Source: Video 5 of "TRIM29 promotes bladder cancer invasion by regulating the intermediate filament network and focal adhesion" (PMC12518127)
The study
The authors use cultured human invasive bladder cancer cell lines, with TRIM29 intact (wild type) or knocked out by CRISPR-Cas9, to test whether and how TRIM29 affects cell migration, keratin 14 intermediate filaments and focal adhesions (the sites where cells attach to the matrix).

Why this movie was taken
It is one of four movies (Videos 5-8) made to follow focal adhesions in live cells. Cells express mCherry-tagged paxillin (red), a focal adhesion protein. They were grown on collagen-coated cover glass inside a culture insert; the insert was removed so that cells could migrate, and the migration area was imaged by confocal microscopy (63x oil, seven z slices). The video has no detailed caption: by its place in the series it is probably wild-type UM-UC5, but the cell line (UM-UC5 or UM-UC14) and genotype are not labelled. Single panel; 121 frames, 3 min apart; printed clock (h:min:s) runs from 0 to about 6 h. Scale bar 20 µm.

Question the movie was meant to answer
How do paxillin-marked focal adhesion sites behave over time in these cells during migration?

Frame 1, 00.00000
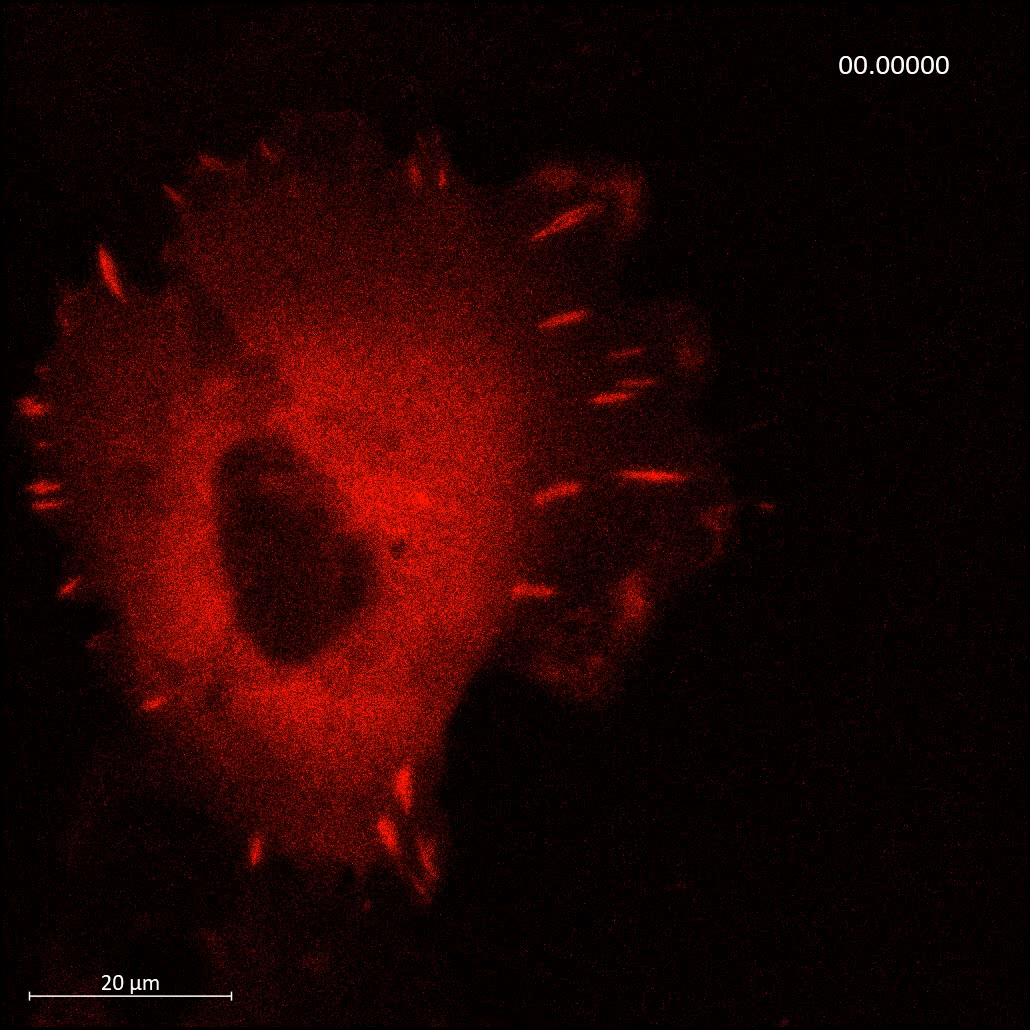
A bladder cancer cell is poised to crawl over collagen, gripping it through focal adhesions, where integrins bind the matrix outside and, through talin, vinculin and other partners, couple to contractile actin bundles inside. Paxillin is a scaffold at these sites, so mCherry-paxillin reports where adhesions assemble, enlarge and come apart. In other migrating cells, small adhesions form under the advancing lamellipodium; some mature under myosin tension, while others disassemble, and rear adhesions must release for the body to follow. The study asks whether TRIM29 affects this cycle, perhaps through keratin 14; this cell's genotype is not labelled.

At the start the cell is well spread and already polarised. It extends a broad, thin lamella away from the nucleus, its edge carrying diffuse paxillin folds that are probably ruffles. Elongated adhesions, roughly 3–7 µm long, lie well behind that edge and point toward it, as expected of mature adhesions pulled along actin bundles. Around the rest of the margin, shorter adhesions sit right at the edge, some at the tips of pointed corners, suggesting tension there. The cell is not alone: barely labelled cells, which carry little mCherry-paxillin, already touch its tail and one flank, so only its front faces open collagen. Much paxillin remains diffuse in the thick cytoplasm around the nucleus, which largely excludes it: a soluble pool that can supply new adhesions. One frame cannot show which adhesions are growing or dissolving.

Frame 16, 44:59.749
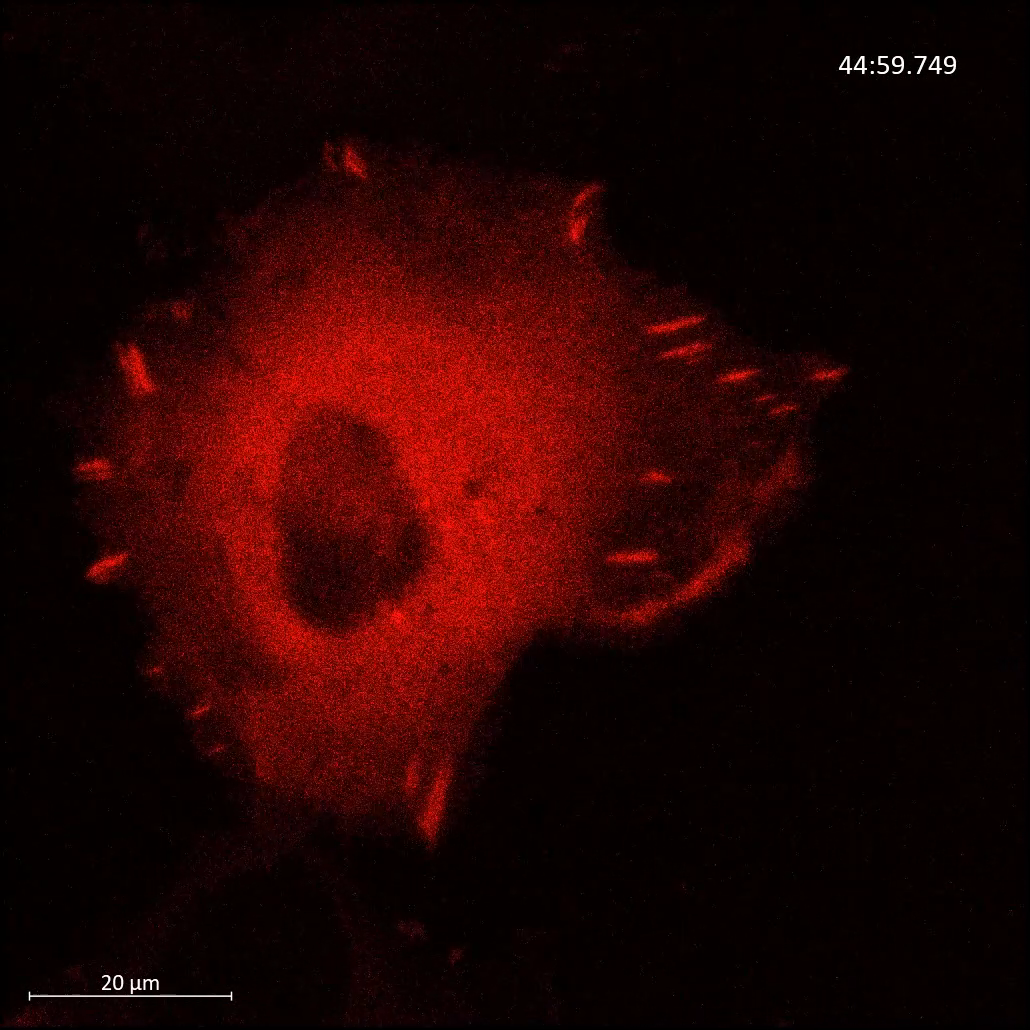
The cell is now crawling, and its front and rear adhesions behave differently. Over 45 minutes the nucleus moves about 6 µm forward and the leading edge roughly 10 µm. The front advances by trial: several ruffling lobes extend and withdraw, and after about 30 minutes one lobe beside the old lamella takes over, with a new row of slender adhesions beneath it. These probably matured from small contacts under the lobe, stabilising it against retraction.

Behind this, two adhesions at the lamella's base dissolve within about 15 minutes, while a long one further forward holds its place, shrinking only near the end. At the rear, adhesions slide several micrometres inward rather than simply vanishing, one by nearly 10 µm, mostly in the first 25 minutes. Stationary front adhesions rule out simple stage drift. Probably actomyosin tension drags these weakening rear contacts, with paxillin lost at the outer end and added at the inner one.

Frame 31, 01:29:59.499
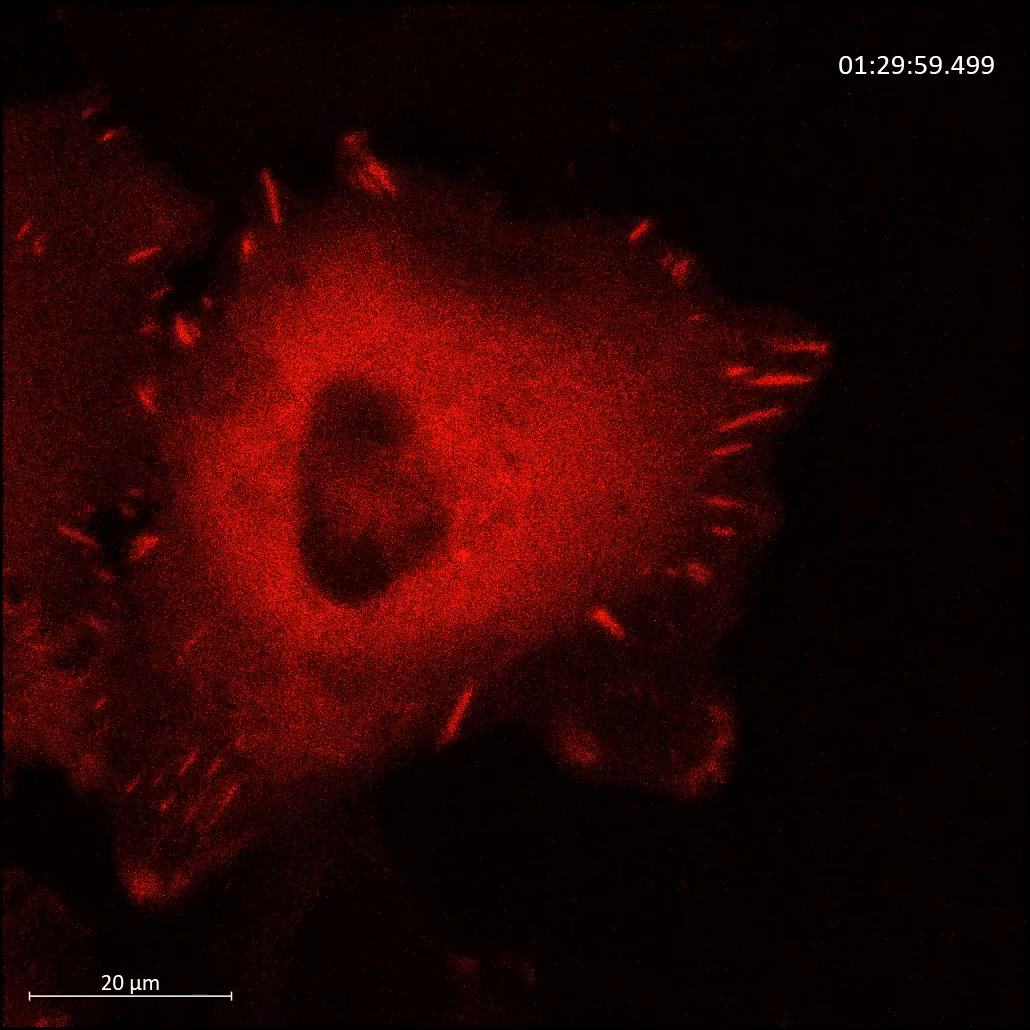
The cell largely stops advancing and tests new directions. Its nucleus moves only about 3 µm and the front corner gains almost nothing. One thin lamella instead swings off the front and spreads about 20 µm along the open side flank by 1 h 03 min, then collapses completely within about 9 minutes; later lobes at the front corner and this flank are smaller. Only a few faint paxillin dots appear under the large lamella, whereas the edge holds better where long adhesions line the front corner, which supports the idea that maturing contacts stabilise it. This row is renewed: older adhesions behind it dissolve while others assemble nearer the edge.

Rear retraction continues: the rear-flank adhesion slides about 9 µm inward, over half of that in the first 15 minutes. From about 65 minutes, part of the trailing edge protrudes again. A small contact there elongates as the edge passes it, then nearly vanishes by 90 minutes, while slender adhesions appear nearer the new tip.

A dim neighbour crawls in and meets the rear at about 75 minutes, after this lobe began, so that contact probably did not trigger it. The lobe does grow out beside the barely labelled cell already touching the tail, so contact with that cell could have contributed. The leader and the new neighbour keep adhesions beside the remaining gaps; paxillin cannot show whether cell–cell junctions form.

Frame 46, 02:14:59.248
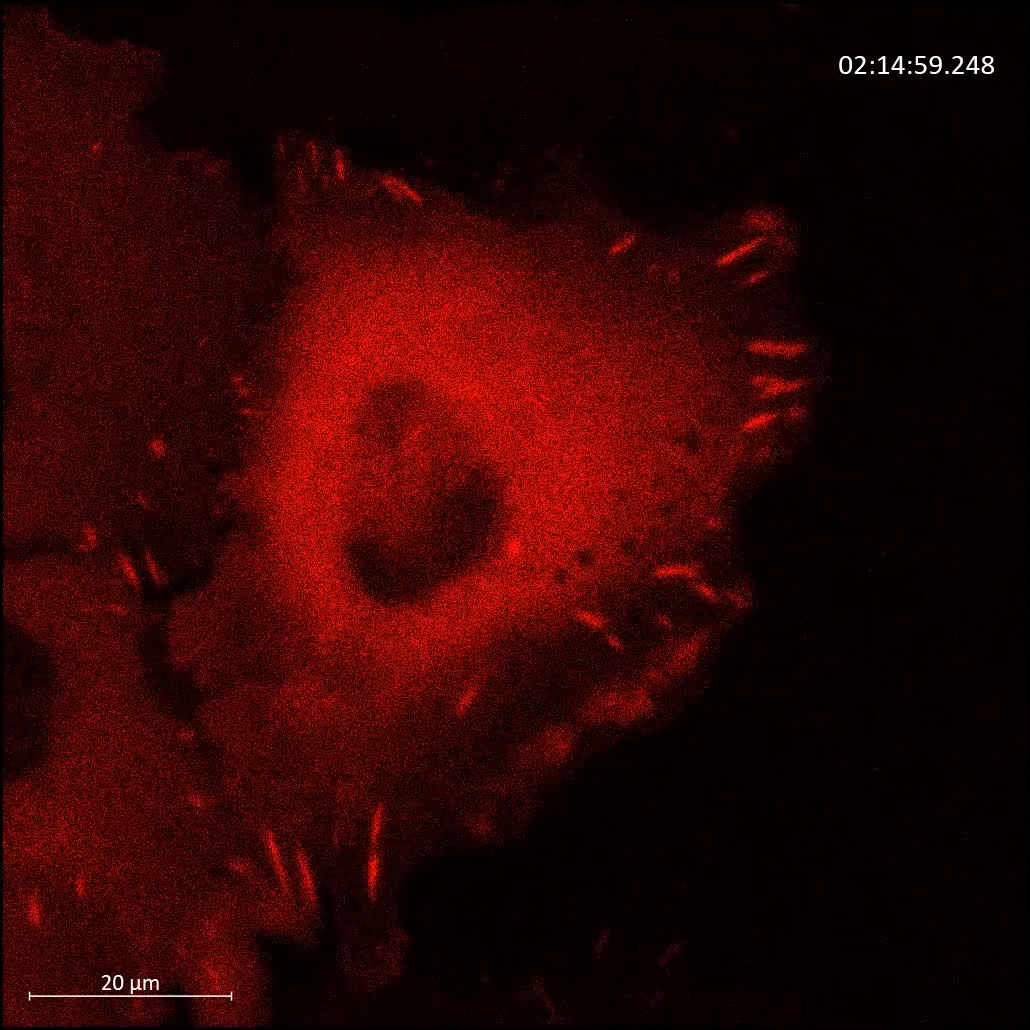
The cell's body keeps moving forward although its front gains little lasting ground, probably because contraction and rear retraction continue while protrusions fail to hold. The nucleus advances by about 5 µm and the rear margin withdraws, its contacts shrinking or disappearing. At the front, narrow spikes and then a broad ruffling lobe reach past the old corner, the lobe by about 10 µm. The lobe peaks near 2 h and mostly collapses by 2 h 15 min. The bright paxillin patches near its edge change shape and position every few minutes, so they are probably ruffles rather than adhesions; without fixed, elongated contacts, nothing visible anchors the lobe. One corner adhesion holds nearly the same position throughout, while the smaller ones beside it turn over.

The side flank then takes over, spreading roughly 10 µm in the last 9 minutes. Its two older adhesions stay nearly in place and dim as the edge passes them, consistent with disassembly behind fresh protrusion. Toward the rear, new adhesions grow to 6–9 µm from about 1 h 54 min, though some may belong to the neighbour. Neighbours follow closely, narrowing the rear gap. Small paxillin-free spots near the collapsed lobe could be macropinosomes.

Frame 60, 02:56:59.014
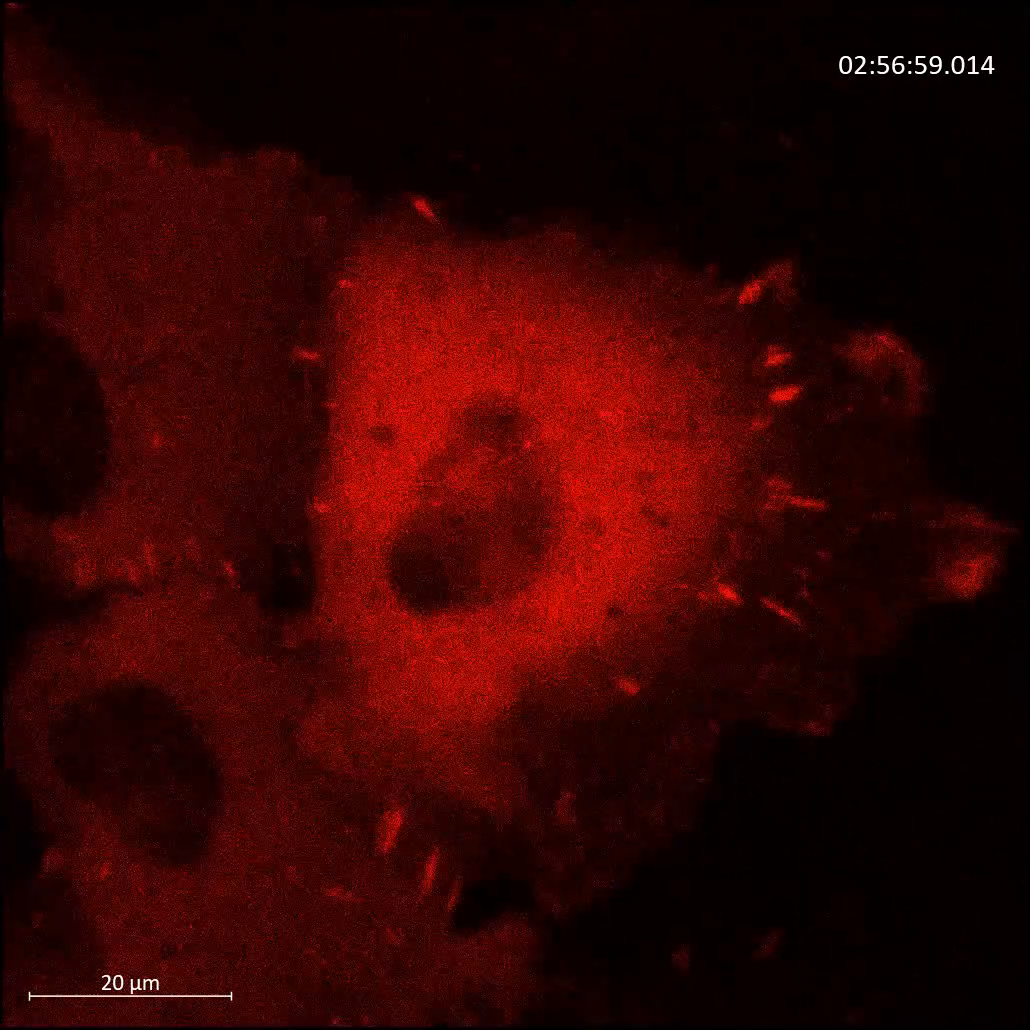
The cell breaks its stalemate by collapsing one protrusion and building a larger one. The side lamella, which had seemed to take over, retracts almost fully by 2 h 36 min, leaving a concave edge strung between the front-flank adhesions and one rear adhesion. That rear contact holds its place and thickens as the edge withdraws, then shortens once the flank spreads again. Paxillin is probably being recruited under tension concentrated there, although tension itself is unseen.

The front meanwhile tests a lobe and a spike at the corner, and the spike largely withdraws by 2 h 42 min. A broad, thin lamella then sweeps over front and flank, reaching almost 20 µm past the old front by 2 h 57 min. The front adhesions stay put and shorten as it passes, again consistent with disassembly behind protrusion. Ahead of them are mainly ruffles, so this advance may not yet be secured.

The nucleus moves about 5 µm forward, the rear withdraws, and neighbours follow closely, one nucleus advancing over 10 µm.

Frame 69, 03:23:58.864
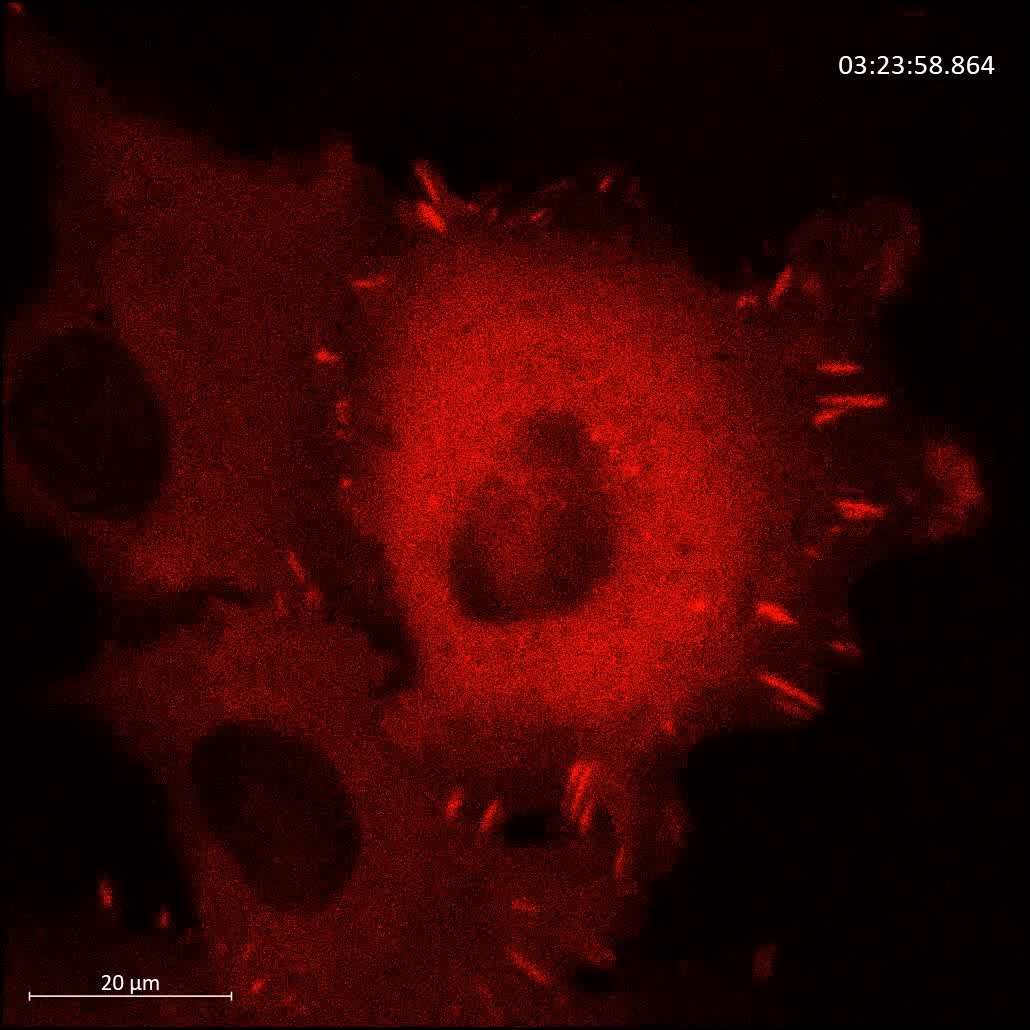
The cell converts part of its unsecured advance into a firm hold and loses the rest. The outer lamella withdraws by roughly 10 µm within the first 9 minutes, bearing out the earlier doubt. At 3 h 06 min, fresh paxillin contacts lie ahead of older ones; by 3 h 15 min a row of slender adhesions sits about 6–8 µm ahead of the old row, whose outer members have faded while contacts nearer the side flank persist. Probably integrin contacts formed under the lamella and lengthened under actomyosin pull, holding the edge. From this line, new ruffling lobes extend again by 3 h 24 min, while a front-flank lobe has come and gone.

The opposite flank spreads several micrometres, with small adhesions forming beneath it. The nucleus moves about 5–6 µm forward and the rear contracts, opening a narrow gap to the followers. One follower's nucleus advances about 12 µm, so the leader is not simply outrunning them. Adhesions thicken at the concave flank, though some may be the neighbour's.

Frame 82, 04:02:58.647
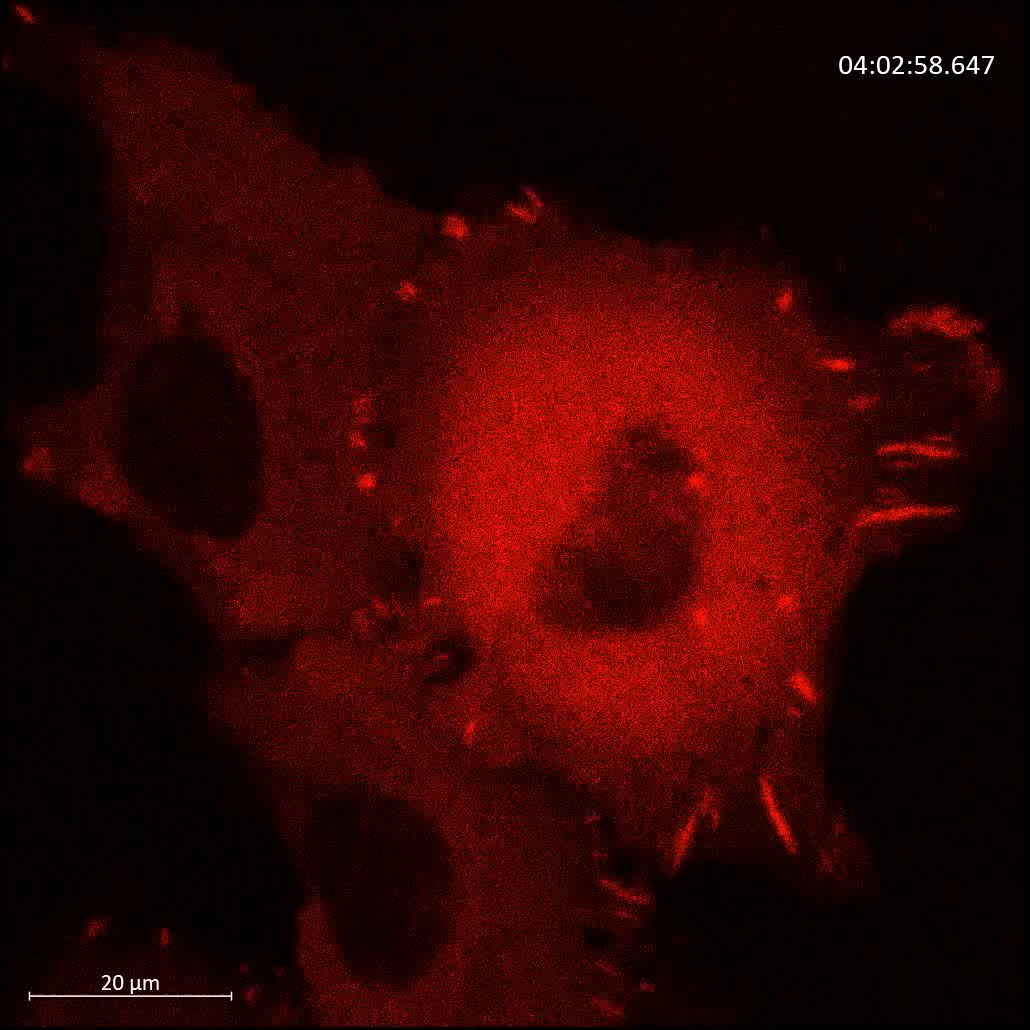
The cell re-anchors its front and pulls its body up behind it. A front lobe reaches about 10 µm past the adhesion row by 3 h 33 min and folds back by 3 h 42 min, but a new contact has formed beneath it from about 3 h 27 min, ahead of an older adhesion. The new contact elongates, and by about 3 h 45 min the two have joined into one adhesion roughly 10 µm long. The longest anchor is therefore built by adding to the outer side of an existing one, probably along a shared actin bundle, although actin is not labelled. By 3 h 51 min the row reaches about 7 µm farther forward, and another lobe ruffles from it. Some older contacts keep their positions on the collagen while shrinking, so the cell is probably crawling over disassembling anchors.

The side flank sends out a second, narrow protrusion from about 3 h 30 min; its tip starts withdrawing by the end, while a long adhesion persists at its base. The edge between the two anchored fronts draws in, a shape expected of contractile cortex pulled between adhesions.

The nucleus advances about 9 µm. A rear-flank contact slides inward and compacts. Both followers' nuclei move 10–12 µm, narrowing the gap the last note described, so the group advances together; paxillin cannot show whether junctions transmit any pull.

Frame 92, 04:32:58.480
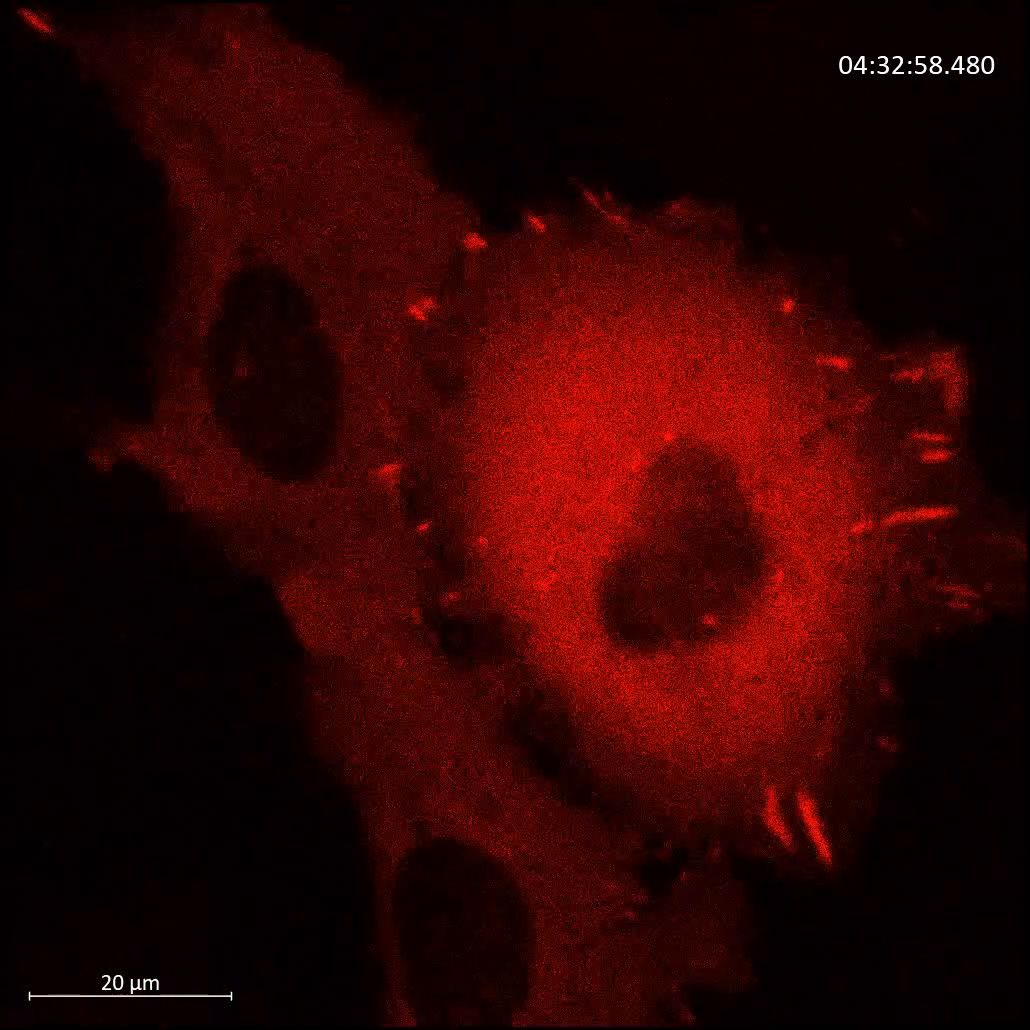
The cell fills the concave bay between its two anchored fronts. The bay holds until about 4 h 12 min; by 4 h 18 min ruffling lobes sprout beside both anchors, and by 4 h 24 min a thin lamella spans it. So contractile tension along this edge does not permanently block protrusion; probably local actin polymerisation overcomes it. The side of this lamella partly withdraws by the end, but a tip remains ahead, with small paxillin contacts that may secure it. The old corner lobe collapses by about 4 h 18 min and later ruffles again.

The longest front adhesion stays fixed on the collagen as the nucleus advances about 6 µm. Its neighbours shorten mainly from their inner ends, consistent with disassembly nearest the cell body. On the side flank, a new adhesion appears outside a persistent one by 4 h 12 min, while an inner one vanishes by about 4 h 24 min.

Rear contacts slide inward about 2 µm. Followers' nuclei advance 9–10 µm, and one extends a lobe alongside the leader, though a thin gap opens between their bodies.

